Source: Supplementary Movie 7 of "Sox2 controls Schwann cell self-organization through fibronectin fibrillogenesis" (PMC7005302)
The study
The authors use the rat Schwann cell line RSC96 in flat culture to study how the transcription factor Sox2 and the matrix protein fibronectin (FN) relate to Schwann cell behaviour, with nerve repair in mind.

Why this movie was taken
It is one of a set of three, with wild-type cells and Sox2-overexpressing cells filmed in the same medium. Here the cells overexpress Sox2 (retrovirus, clone 2) and have the FN gene knocked out by CRISPR/Cas9. They are in FN-free knock-out serum replacement medium; the methods say cells in this medium were seeded on laminin-coated plates. Single panel, transmitted light, 10X objective, no fluorescent marker. Coloured lines, seen in the last frame but not the first, are tracks of single cells, one colour per cell; they are drawn on afterwards. The legend gives one frame every 25 min for 72 h, but the file has 317 frames, more than that predicts, so time per frame is uncertain. No clock or scale bar is visible in the first or last frame.

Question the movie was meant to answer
How do Sox2-overexpressing Schwann cells without their own FN move and arrange themselves over time?

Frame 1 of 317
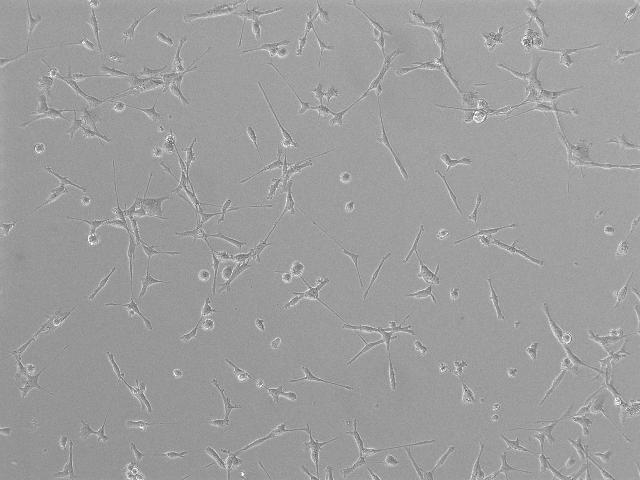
These Schwann cells have attached to the substrate and put out processes, but they remain sparse and share no common direction. Most are bipolar spindles or have three or more processes, as expected of Schwann cells gripping laminin through integrins, probably with actin pushing out the tips and myosin pulling the cell body after them. Many already touch end to end or side by side, forming short branching chains and small clumps separated by wide bare areas. A few are broad and flat. Scattered round, refractile cells could be dividing, weakly attached or dying; one frame cannot tell these apart.

In injured nerve, Sox2 is known to hold Schwann cells in an immature state and, downstream of ephrin-B/EphB signalling, to bring N-cadherin to cell contacts, so that the cells sort into cords that guide regrowing axons. Fibronectin gives migrating cells an additional integrin ligand, and cells can assemble it into fibrils that neighbours follow. Here Sox2 is forced high while the cells' own fibronectin is removed and the medium supplies none, leaving mainly the laminin coat and cell–cell adhesion. The film therefore tests whether high Sox2 can still drive movement and collective order without that matrix. The present contacts may simply reflect seeding, so they do not yet show active clustering.

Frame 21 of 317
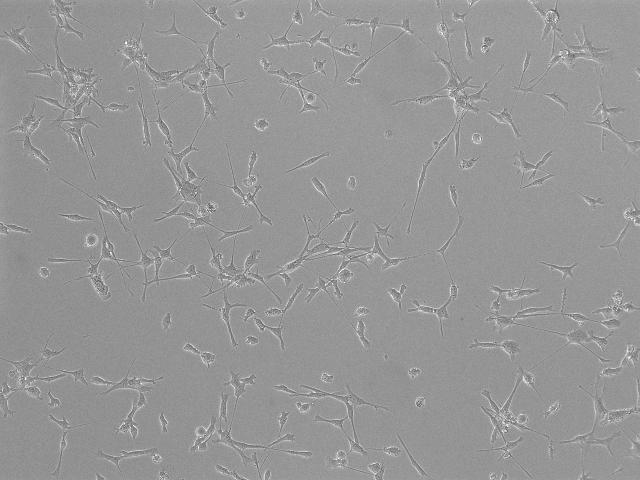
Without their own fibronectin, these Schwann cells are still highly motile, and they keep making and breaking contacts. Hardly any of the opening arrangement survives: chains have come apart and others have formed elsewhere. Near the centre, where a lone spindle lay, cells have gathered into a band of partly side-by-side spindles, mostly in the later part of this interval. So the contacts now present were made by migration and are no longer just a legacy of seeding.

Clustering remains loose. In the upper right-centre, cells persistently radiate from a shared hub, while other groups reshape or disperse and wide gaps remain. This fits adhesion strong enough to hold cells briefly, perhaps through N-cadherin, while traction on laminin pulls them apart; neither molecule's role is visible here. Neighbours align locally, but no field-wide direction emerges.

A round cell with side lobes need not be dividing. At lower left, a rounded cell is flanked for a time by two small neighbours; one lets go and moves off while the other stays attached end to end, and the round cell itself remains whole. The two-cell figure seen there now is therefore a brief contact, not a pair of daughters.

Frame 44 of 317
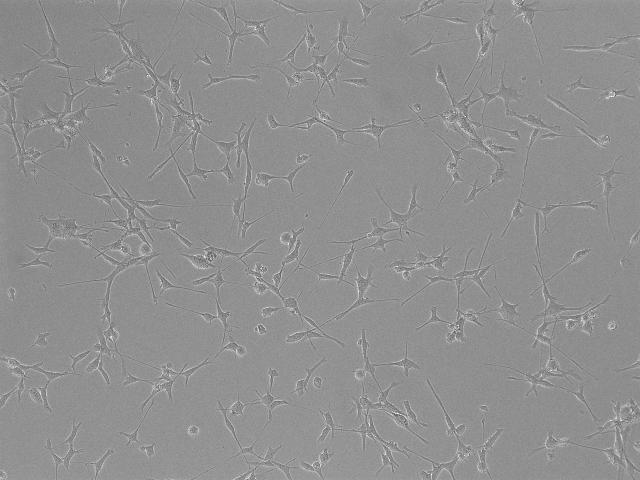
The Schwann cells keep exchanging neighbours, but now they also bridge gaps between groups. At left, a cell from the upper group reaches a long process down to the lower cluster, cells then occupy the gap, and by now a thin end-to-end chain joins the two beside a wide bare area. Process contact thus precedes the link; the process probably anchors on laminin or on another cell and pulls its body along, although chance meetings could also contribute.

Links remain reversible without the cells' own fibronectin. The upper-right hub opens into a long chain, which breaks before cells regroup nearby as an elongated clump. The central band splits and loses its side-by-side order within about the first third; cells linger there as crossing spindles before spreading into small groups. Cell–cell adhesion therefore seems to favour temporary cords over stable aggregates, still without a common direction.

At left, one smooth, round cell becomes two within a single frame step, early in the interval, and the pair stays together in place for several more frames. That sudden split is the clearest sign so far that these cells divide.

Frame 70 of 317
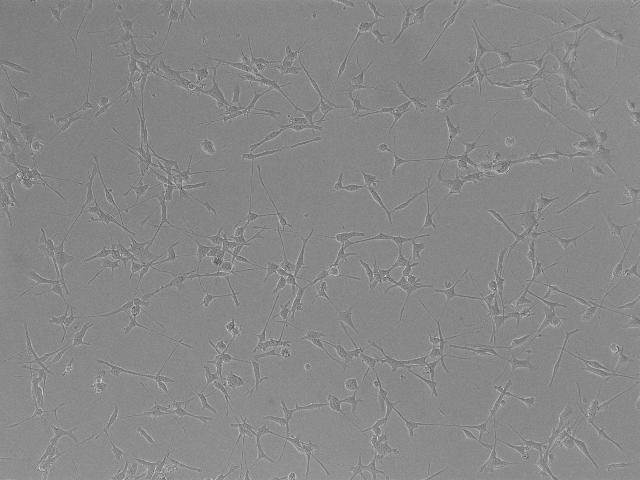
The Schwann cells keep turning over their links instead of building on them, so the population behaves like a dynamic network whose strands last only briefly. The left-hand bridge from the previous note persists for a while as a chain, then gives way to separate, loosely grouped spindles. At lower right, cells join into a long oblique cord, split, reconnect as a branching arc, and end as short, mostly upright strands. At upper right, an oblique group lasts through much of the interval, then reorganises; only late does a dense, nearly horizontal cord appear.

Compact clusters of rounded cells at lower right have largely given way to spread, process-bearing cells. The cells' own fibronectin is therefore not needed for them to spread or form cords, though the laminin coat probably supplies traction. In other Schwann cell cultures, N-cadherin serves both adhesion and contact repulsion, and the repulsion persists within Sox2-driven clusters (PMC11052573); the same mixture of holding and pushing away could explain the turnover here, although protrusions that simply change direction could too. Groups share an axis locally, but the field still has none.

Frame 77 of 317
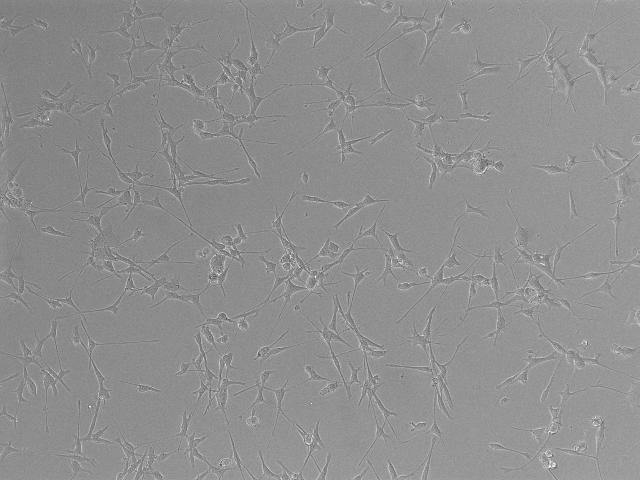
The Schwann cells now show both fates of a cord: pulling together into a clump, or realigning into a new bundle. The dense, nearly horizontal cord at upper right first loses its outer end, where cells separate partway through the interval. The remaining cells then draw into a much shorter, compact knot with rounded cells at one end. At lower right, two upright strands likewise merge into a hub with processes radiating outward. Actomyosin tension in cells that still adhere to each other probably causes this compaction once a weak link or a grip on laminin gives way, though cells crawling inward could look the same.

Just beside that hub, crossing spindles turn into a steep, side-by-side bundle, so close alignment does not require the cells' own fibronectin. Compact clusters and spread, process-bearing cells thus appear to alternate. The bundles remain local, with no field-wide axis.

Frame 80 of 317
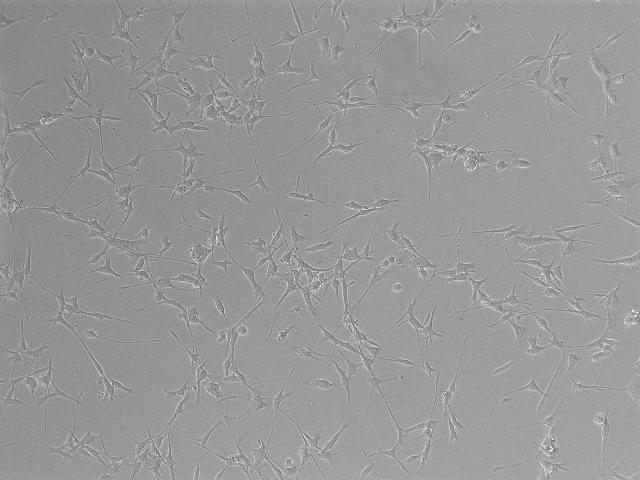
The Schwann cells now join separate groups by lateral bridges, and gaining one contact can accompany losing another. A spindle projecting from the lower-right hub reaches the steep bundle beside it early in the interval and briefly spans the two. The hub's cells then separate downward and outward, leaving the spindle on the bundle side, attached to a thin strand. This looks like a tug-of-war between adhesive contacts and traction on laminin, although the hub cells may simply have crawled away. Meanwhile the bundle's lower end lengthens and joins a cell at the foot of the neighbouring strand, closing a loop.

At upper right, elongated cells line up end to end until a long chain links the central strand to the radiating group. Farther down, a rounded cluster opens into spread spindles, while the compact knot above persists. Compaction is therefore reversible in some groups, and linkage extends across greater distances without the cells' own fibronectin. The strands still share no field-wide axis.

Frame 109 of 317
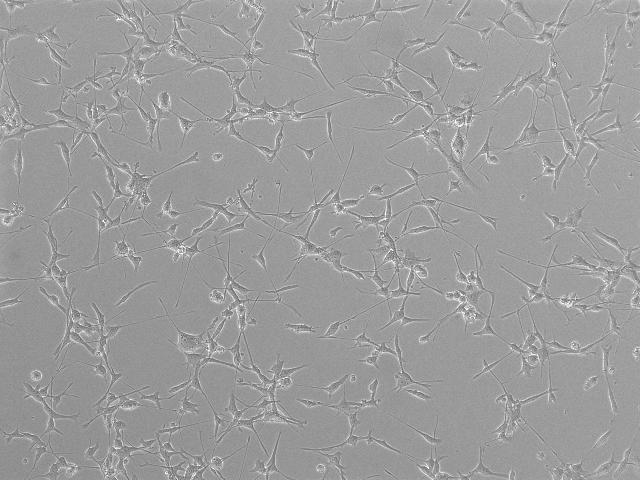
The Schwann cells can hold one aggregate together while the strands around it keep turning over. The upper-right knot stays near its original site throughout and by now is a hub from which spindles radiate. It could be held by strong mutual adhesion, perhaps N-cadherin, or by continual replacement of its members; without following each cell, these cannot be separated. The chain that joined the radiating group to the central strand breaks early, and the loop at lower right does not survive either.

A large round cell sits on the knot's edge through most of the interval and then lengthens into a broad spindle hanging from the hub, without dividing. It stays round far longer than mitosis normally lasts, so reversible rounding, perhaps from weakened grip on laminin, fits better.

At left, the oblique chain thins to a process as its cells draw into compact clusters. These later loosen; a broad, fan-like spread appears from one hub, and by now a new chain from above joins a compact hub nearby. Without their own fibronectin, cells therefore cycle between cord and cluster, probably as contractility and adhesion alternate with traction on laminin. Still no shared axis emerges.

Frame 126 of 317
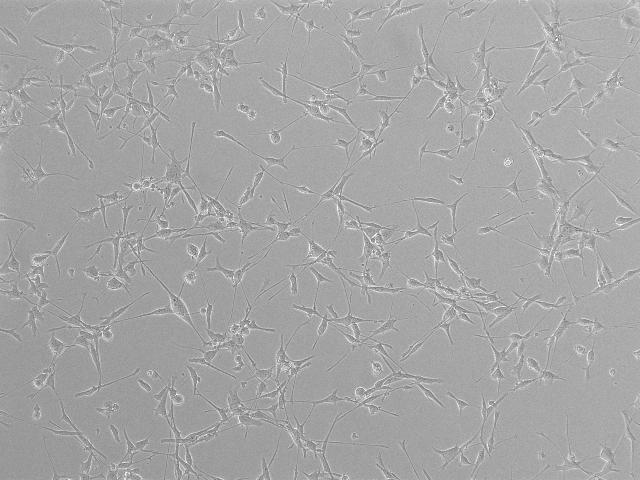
A single large Schwann cell shows how a process can guide movement without the cell's own fibronectin. Beside the lower-left cluster, it lengthens a thin process across bare space; its broad body then narrows and pulls away from its neighbours along that axis while the tip is still free, and only afterwards does the tip meet the group above. It ends tethered by a tail. Because the body moved before the tip touched another cell, the pull probably came from grip on laminin, with actin extending the tip and actomyosin drawing up the body. This supports the process-before-body sequence noted earlier.

Next to it, a long oblique cord collapses early into a star-shaped hub that lasts, its processes later reaching toward the large cell. Right of centre the opposite happens: clumped cells draw out into a dense, nearly horizontal cord. The upper-right aggregate persists, though somewhat displaced, and the large cell hanging from it rounds up again.

One blebbed, round cell shifts a little early on and then stays in place, longer than typical mitotic rounding on either possible timescale, so this one is more probably dying or poorly attached. The field still lacks a shared axis.

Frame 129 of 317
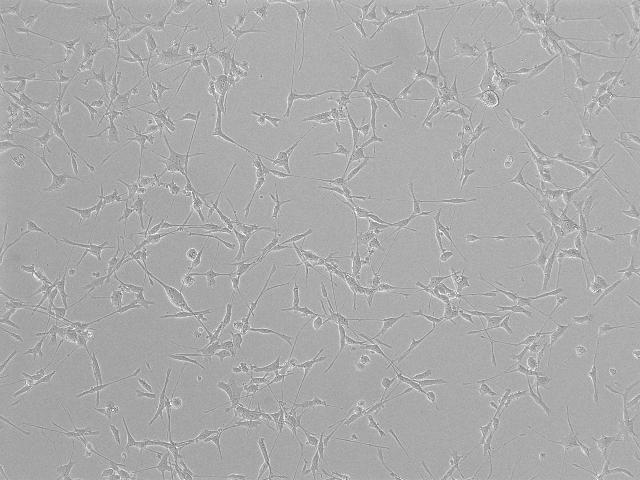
The Schwann cells keep rebuilding their links over just three frame intervals, and they use more than one route. Below the upper-left-centre cluster, cells draw out downward until they meet a long spindle end to end, so the new strand forms from both partners and not only by one cell moving after its process. At right, a spindle sends a long, straight process into the strand-like aggregate, but its body stays at the far end. This qualifies the process-before-body sequence: contact can leave a tether, probably balanced by laminin traction, without pulling the cell in. The nearly horizontal cord right of centre meanwhile contracts partly into a hub.

Upper left of centre, two adjoining round cells spread into two small, process-bearing cells, probably daughters after division. The large round cell on the upper-right knot instead looks larger and more sharply rimmed, without dividing. It has rounded and elongated before without producing daughters, so swelling, fusion or a lost grip fits better than ordinary mitosis. The links remain local, without a shared field-wide axis.

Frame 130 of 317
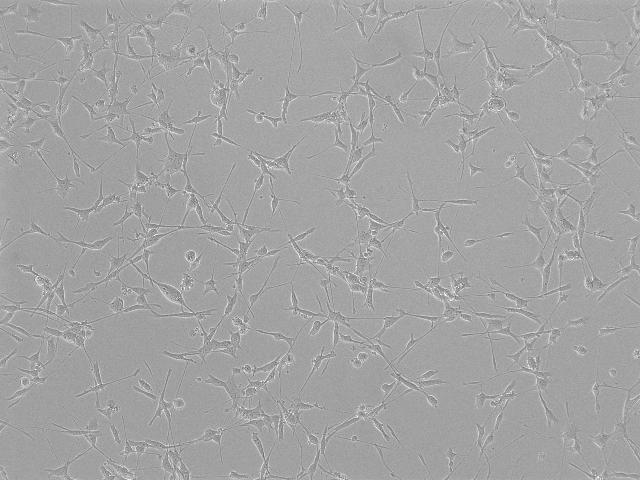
The Schwann cells remodel several contacts within a single frame interval, so individual links can be shorter-lived than the groups they join. In the lower-left group, a star-shaped cell that had connected a round cell to the cells on its right now stands alone with shortened processes. Close by, a spindle moves up and away from a compact hub but keeps a thin tail on it, while a small cluster joins a neighbouring spindle through a new process. Local actomyosin retraction against laminin grip and cell–cell adhesion probably decides which links give way.

The large cell barely moves and remains tethered at both ends, perhaps because opposing pulls balance. The round cell released by the star-shaped one now has a more fragmented, blebbed edge, which favours dying over division. Another cell nearby rounds up; mitotic entry or loss of grip could explain that. Above, the recently formed strand below the upper-left-centre cluster appears to be parting already.

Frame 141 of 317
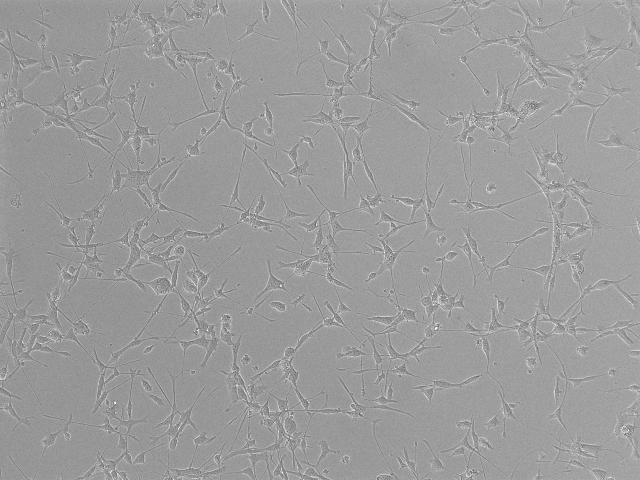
The Schwann cells are now consolidating some strands into straighter, denser cords while other links fail. At right, a loose, branching network first draws into a thick strand, shortens at its lower end, then lengthens into a steep, narrow cord. Below it, scattered spindles line up late in the interval as a nearly horizontal chain, and the cord reaches this chain at a branching junction. Tension between cells that adhere to each other probably straightens the cord, though crawling along neighbours could also align it.

Meanwhile the hub right of centre stretches into an oblique cord toward those spindles, then parts and compacts again, so the same group moves from cluster to cord and back without its own fibronectin.

The large round cell at the end of the upper-right knot is sharply rimmed for most of the interval, then loses its rim and becomes a single granular oval. No daughter pair appears and it does not break into fragments, so it is probably flattening onto the substrate or its neighbours. Cords remain locally oriented, with no field-wide axis.

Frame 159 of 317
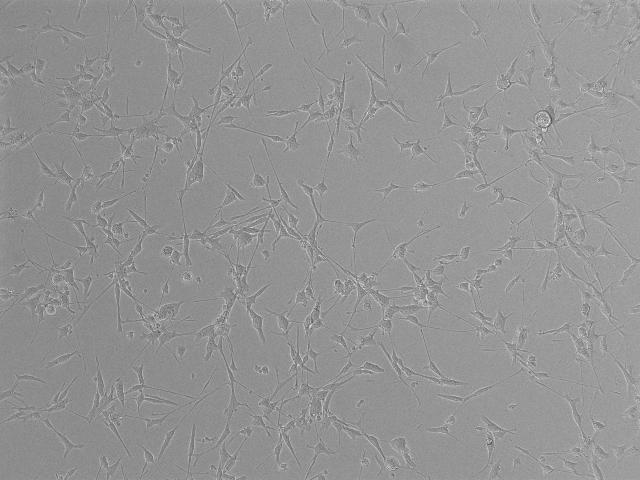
The Schwann cells can rebuild a cord near its old site after it comes apart. The steep right-hand cord first straightens, then frays into crossing, oblique spindles as its junction with the horizontal chain below disappears. Cells later gather into an upright strand again, now continuous upward toward the large round cell near the upper-right knot. Neighbours that stay in contact probably guide the regrouping, with protrusions on laminin drawing them back together; chance re-encounters at this local density could also do it.

Near the centre, separate clusters draw out and join into a long oblique cord running to the hub right of centre. It keeps roughly the same course through the later half of the interval, with side-by-side spindles fanning from its upper end, so some cords persist without the cells' own fibronectin, although the field still has no common axis.

The large granular cell beside the knot rounds up again within about five frames and then stays round, by now bigger and sharply rimmed. It has thus flattened and re-rounded without dividing; swelling, vacuolation, extra genome copies or fusion could account for its size.

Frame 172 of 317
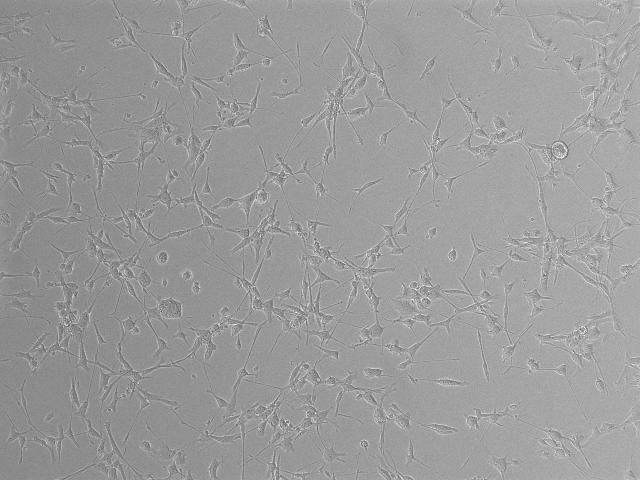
The Schwann cells keep some gathering sites while the cords between them dissolve. The long central oblique cord and the spindles fanning from its upper end break into short groups and crossing strands, yet the hub at its right-hand end becomes compact again. The cord is therefore less durable than my last note suggested. In the upper centre, an upright bundle stays in place and then gains chains reaching up and down to the right. Repeated adhesion, with cells arriving and leaving, could maintain such sites.

At lower left, scattered spindles converge late into a star-shaped hub with long processes, probably drawn together by actomyosin tension. Nearby, a broad granular cell loses the spindles flanking it and becomes compact and polygonal, so release from neighbours can accompany shape change.

The large round cell stays intact and sharply rimmed as it shifts a short way along the right-hand strand, perhaps pulled by attached cells, and a process from the knot reaches it by now. Its long persistence without division further weakens ordinary mitosis. The field still has no common axis.

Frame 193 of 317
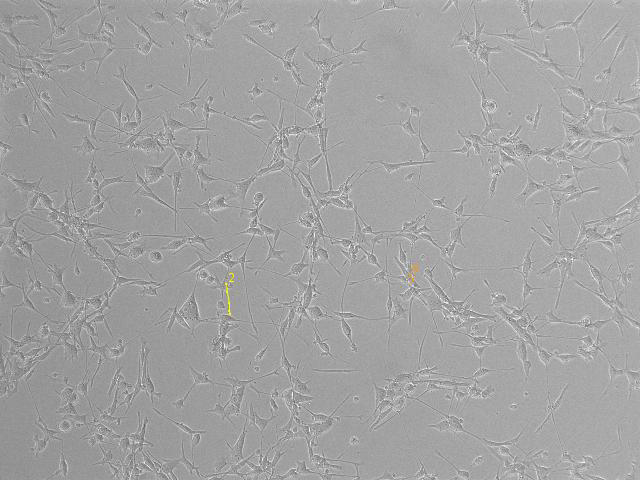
The Schwann cells are drawing out gathering sites into longer, locally aligned strands. The hub right of centre stays a clump of rounded cells through most of the interval, then elongates into a thick oblique cord. Next to it, a separate group compacts, then settles into a bundle on nearly the same slant. Neighbouring groups can thus share an axis without their own fibronectin, perhaps through contact guidance between processes, or by chance. In the upper centre, the hub keeps radiating until late, then opens into an upright chain above a column of cells. A central cord running sideways forms and breaks up, as does the right-hand strand.

The broad granular cell at lower left extends processes again but hardly travels, so protrusion alone does not ensure migration. By contrast, one tracked cell nearby moves steadily upward late on.

The large round cell loses its rim near mid-interval and, over about four frames, becomes a cluster of granular and rounded bodies at the same site. Two broad granular cells then lie there and move apart. Late division, re-spreading beside another large cell, or release of one cell from inside another would all look like this. A rimmed round cell in the clump at the upper right edge is a different cell, present before this one changed. The field still lacks a common axis.

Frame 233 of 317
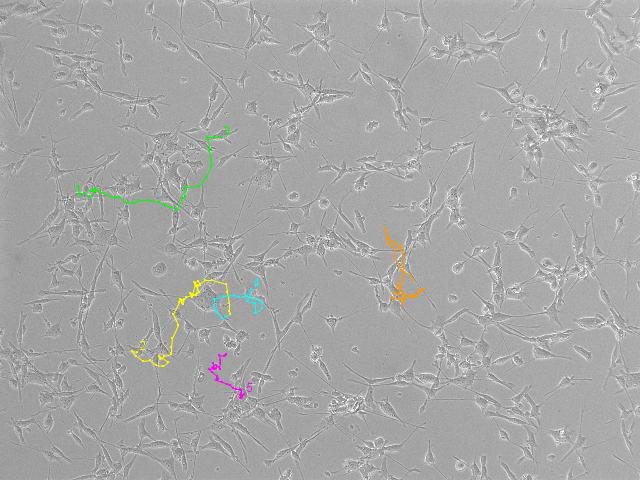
The Schwann cells now show intermittent migration: individual cells pause, run and turn without their own fibronectin. Cell 3 dwells in the left-hand cluster, then crosses to another group and turns upward along its strands. Cell 5 shuffles within a small clump before moving away. The cell that earlier ran steadily upward (cell 2) turns left, dawdles, runs downward and turns again, so that run was only one leg of a winding path. The tracked cell right of centre climbs, then doubles back almost along its own route, as a bipolar spindle would if its leading end switched.

Pauses probably reflect adhesion to neighbours or competing protrusions, and runs one process winning traction on laminin. These paths diverge, which helps explain why groups form without a field-wide axis: the oblique cords right of centre have dissolved, while upper-right cells gather into a compact cluster. One round cell at left stays almost in place throughout without dividing, making ordinary mitosis unlikely there.

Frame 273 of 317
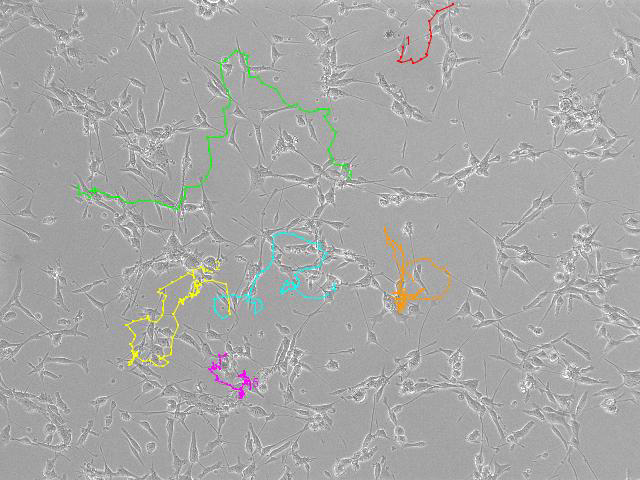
The Schwann cells migrate persistently over short legs, but many of their paths bend back on themselves, so much movement yields little net spread. The tracked cell right of centre dwells in its compact hub until past mid-interval, then leaves sideways, arcs upward and circles back to it, while the hub stays in place. A gathering site can therefore outlast one member's departure, which supports the idea that cells come and go. Cell 2 likewise climbs back to a group it had left, and cell 4 runs up to the central strands, follows them, then doubles back and turns again.

The returns could reflect a retained tail, N-cadherin-like adhesion or guidance along neighbours, though random turning could also close a loop. Cell 3, from the left-hand cluster, instead arches over the upper field and descends to another bundle. Cell 5 stays within its clump. A newly tracked cell, cell 1, comes in from the upper edge late, moves downward, then turns back. Without their own fibronectin, cells still travel, but choose no common direction.

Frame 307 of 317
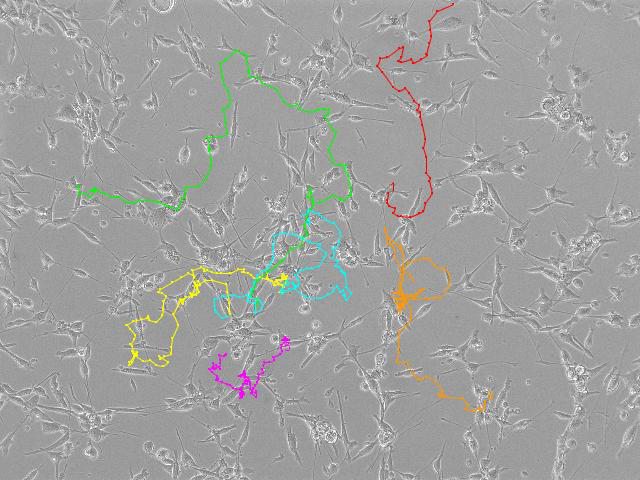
The Schwann cells switch from dwelling to travelling at different times, and some now leave their groups without returning. The cell that had circled back to the hub right of centre leaves early, runs down to the strands below, then turns along them and slows in another cluster. The hub it left persists but stretches into an upright strand. Cell 5 stays in its clump until about a third of the way through, then runs to a nearby group and pauses again. This qualifies my last note: looping limits net spread for some cells, but not all.

Cells 2, 3 and 4, with very different histories, now overlap among the central strands: cell 2 slows there, cell 3 passes through after a pause, and cell 4 loops around them. Neighbouring processes may guide and briefly hold them, perhaps through N-cadherin, though chance crossings are possible. Cell 1 instead makes a long, nearly straight descent before hooking back upward, so without their own fibronectin cells can still hold a direction for a while, probably on laminin, but share none.

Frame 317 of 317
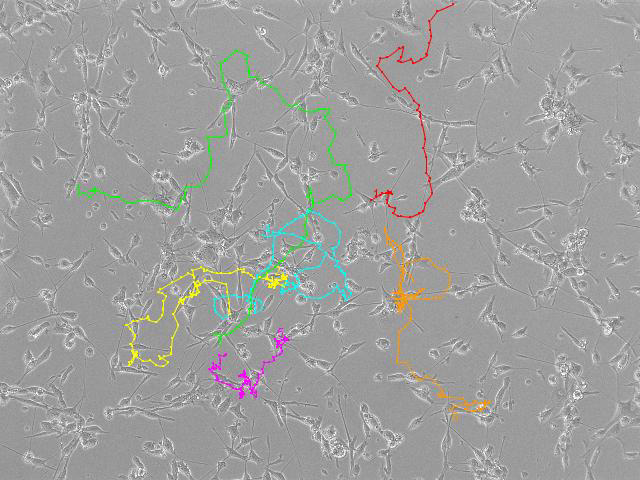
The Schwann cells end the film still remodelling, but more slowly than at the start: over three frames the pattern now changes much less than it did early on. Some cells travel and others dwell. Cell 3 continues down and outward beyond the central strands, its path fairly direct, while cell 4 turns at the top of those strands and runs back down to the left. Cell 2 stays in its cluster and cell 5 only shuffles near its contacts. Cell 1 drifts sideways after its hook, and the cell that left the hub right of centre doubles back within the lower-right group. Local adhesion and competing protrusions on laminin probably set these differences; crowding or declining condition may explain the slowing.

Beside the tracks, spread spindles right of centre draw into a compact, rounded clump, while the chain next to cell 5 rearranges its links. So even without their own fibronectin, these Sox2-high cells migrate and form local cords and clusters, but reach no stable, field-wide alignment. This film alone cannot assign that disorder to fibronectin loss; that needs the companion movies.

